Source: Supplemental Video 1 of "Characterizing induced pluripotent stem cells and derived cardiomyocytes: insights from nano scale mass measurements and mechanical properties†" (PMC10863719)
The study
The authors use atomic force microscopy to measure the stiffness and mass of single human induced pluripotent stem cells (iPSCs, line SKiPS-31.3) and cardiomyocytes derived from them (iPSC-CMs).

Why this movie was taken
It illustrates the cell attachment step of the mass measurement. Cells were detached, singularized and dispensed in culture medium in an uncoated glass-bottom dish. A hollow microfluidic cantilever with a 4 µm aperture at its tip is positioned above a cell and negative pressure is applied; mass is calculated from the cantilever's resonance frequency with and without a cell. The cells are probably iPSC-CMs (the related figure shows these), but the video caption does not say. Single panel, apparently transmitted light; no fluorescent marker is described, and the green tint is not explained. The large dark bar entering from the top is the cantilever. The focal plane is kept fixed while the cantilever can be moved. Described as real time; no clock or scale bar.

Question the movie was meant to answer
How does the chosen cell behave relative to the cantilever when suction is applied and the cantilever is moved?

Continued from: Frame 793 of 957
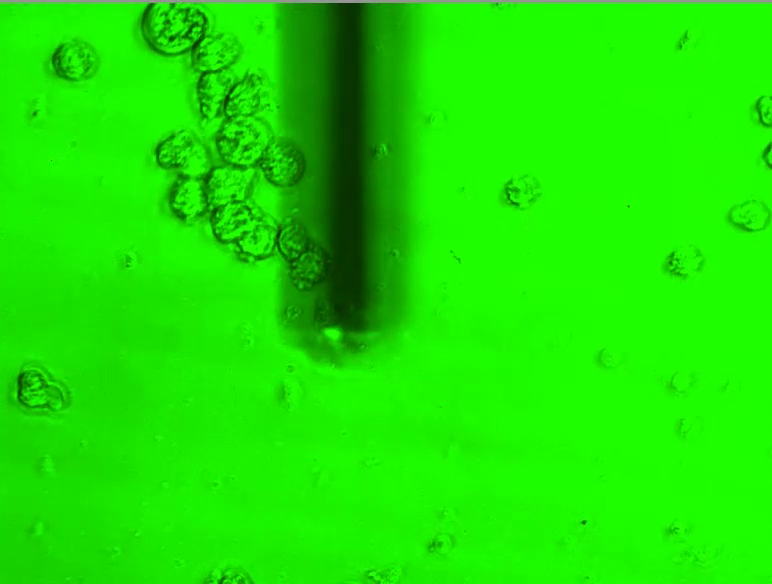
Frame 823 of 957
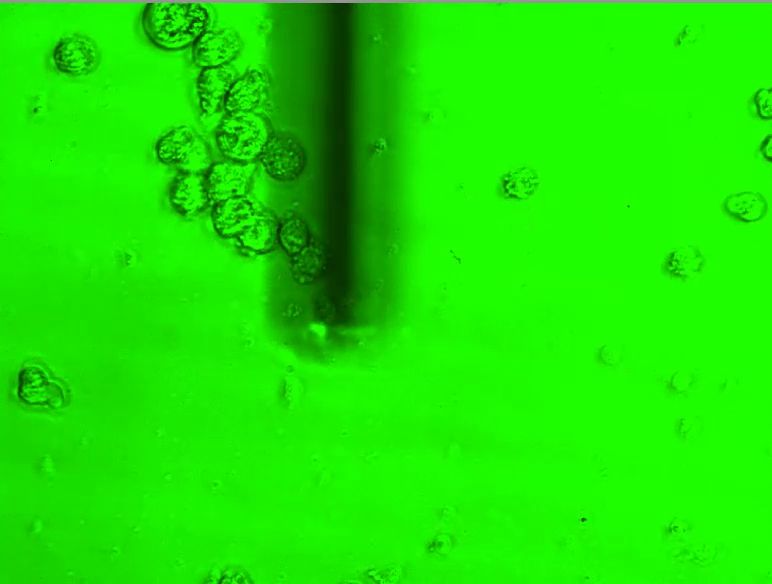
The target cell probably stays with the cantilever as the lift finishes and levels off. Early in the interval the cantilever's shadow shifts toward the chain and softens further, then settles. The bright spot shifts with the tip by about a quarter of a cell width, so it belongs to the tip and not the glass, although it could still be light through the aperture instead of the cell acting as a lens. The dim, rounded shape behind the tip stays where it is during that shift and is now outlined as less than half the target's width, so it rests on the glass and is too small to be the target. Small fragments also show through near the tip, but no focused cell of the target's size appears, strengthening the case against a cell left behind. The target's cortex and seal remain invisible.

The chain makes a short slide along the cantilever toward its base and stops as the cantilever settles, keeping its order. It does not follow the tip's sideways shift, again arguing for flow and not a tether. Several free cells on both sides take a similar step, while one distant cell hardly moves, consistent with patchy adhesion to the uncoated glass.

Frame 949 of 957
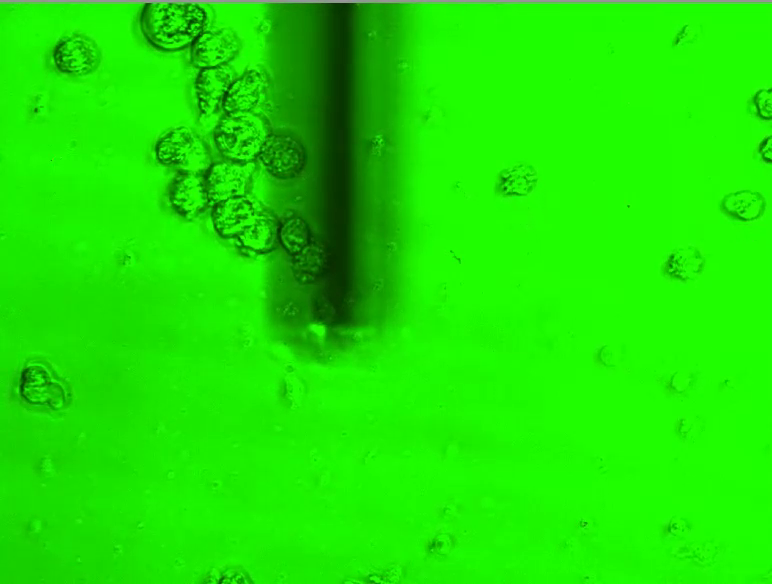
The target cell probably remains suspended from the still, raised cantilever, with the load on it now steady. The tip's bright spot and the shadow stay essentially unchanged, and no focused cell of the target's size settles back onto the glass around the tip. The darkest strip of shadow there is now narrower than the target, so a dropped cell should show at least part of its margin; only the small rounded body behind the tip does, unmoved. Suction therefore likely keeps balancing the cell's weight, while its cortex, any membrane tongue and the seal cannot be seen. A free-hanging cell is also what the mass measurement needs, since a cell still touching glass would disturb the cantilever's resonance.

With the cantilever at rest, the chain stops sliding and keeps its order; its members and a few free cells only creep by small amounts in differing directions. This supports flow driven by the lift as the cause of the earlier movement, with weak residual currents continuing. The lobed cell edges slightly toward the cantilever, its lobe intact, so the lobe shows no sign of retracting.

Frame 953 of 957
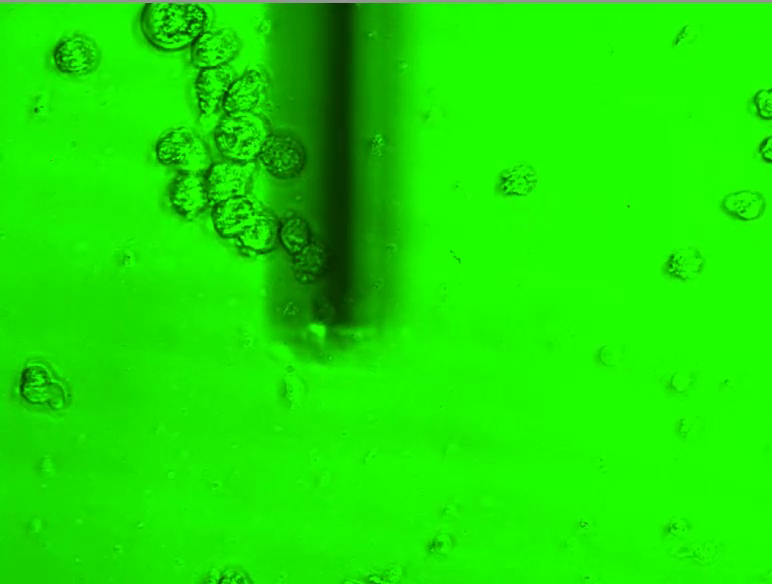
The target cell shows no visible release over these four frames, a fraction of a second at real-time playback. The raised cantilever is still and its tip's bright spot unchanged, so suction and the cell's weight are probably still in balance, although the cell's cortex and seal remain out of view.

The dim, rounded body just behind the tip also stays put on the glass. At less than half the target's width it is more likely a fragment or small cell than the target left behind, and no larger cell shows at either side of the dark core.

The chain keeps its order and the free cells stay essentially where they were, as expected for weakly attached cells once lift-driven flow has died away. No cell twitches, but this interval is too short to judge whether they are beating cardiomyocytes.

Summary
The rounded, detached human cells, probably iPSC-derived cardiomyocytes, rest weakly on uncoated glass. A cell is held if suction at the narrow aperture exceeds that grip while its actin cortex resists being swallowed. The movie has no clock, so times are frame numbers, and its picture often refreshes only every several frames. Small fragments creep under the tip and the target turns slightly before frame 243. The target then fades at 245, perhaps caught in motion, and by 255 has jumped inward by about 40 percent of its width, too fast for crawling. It stays seated; between about 390 and 580 its exposed part swells and shrinks slightly several times, then settles fuller, with no visible further intake. From 663 it blurs together with the cantilever as both probably rise in steps until about 823. The cell then becomes indistinct, while a bright spot persists at the tip to 953. During the lift the chain and free cells slide, mainly toward the cantilever's base, probably carried by medium flowing in beneath it, and nearly stop once it does.

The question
The movie largely answers it. Under probable suction the cell snaps against the tip (245 to 255) and stays there without visible aspiration (to 663). When the cantilever rises, the cell defocuses with it (663 to 733), and no focused cell of its size is visible on the exposed glass afterward (793 to 953). A rounded body behind the tip is less than half the target's width and stays on the glass while the tip shifts, so it is probably not the target. The authors' caption says the cell is captured and remains attached as the cantilever moves up, and an empty, out-of-focus cantilever in their release movie lacks the bright spot, though it is defocused differently. Capture and lifting are therefore very likely, but not shown directly: the pressure is not displayed and the raised cell's outline is lost. The seal, membrane tongue and mass cannot be judged.

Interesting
The seated target repeatedly swells and shrinks by a few percent of its width (about 390 to 580) while the cantilever and chain stay still. The reversals are clear; the cause is not. Fluctuating suction, rocking on the aperture or slow, irregular contraction are possible. Recording pressure together with a calcium dye or side-view membrane dye would separate them, and blebbistatin would test myosin tension.

The chain keeps its order through the lift-driven flow (713 to 823), but unconnected cells slide with it, so the strength of its contacts is hardly tested. Cadherin staining, and calcium chelation compared with DNase under a measured shear flow, would separate cadherin junctions from sticky DNA debris.

The isolated lobed cell keeps its clear lobe throughout, through frame 953. Persistence is clear, but whether it is a stalled bleb from membrane–cortex detachment or a second, damaged cell is uncertain. A viability dye, annexin V, a nuclear stain and an actin reporter would test this, and show whether detachment injures cells before weighing.

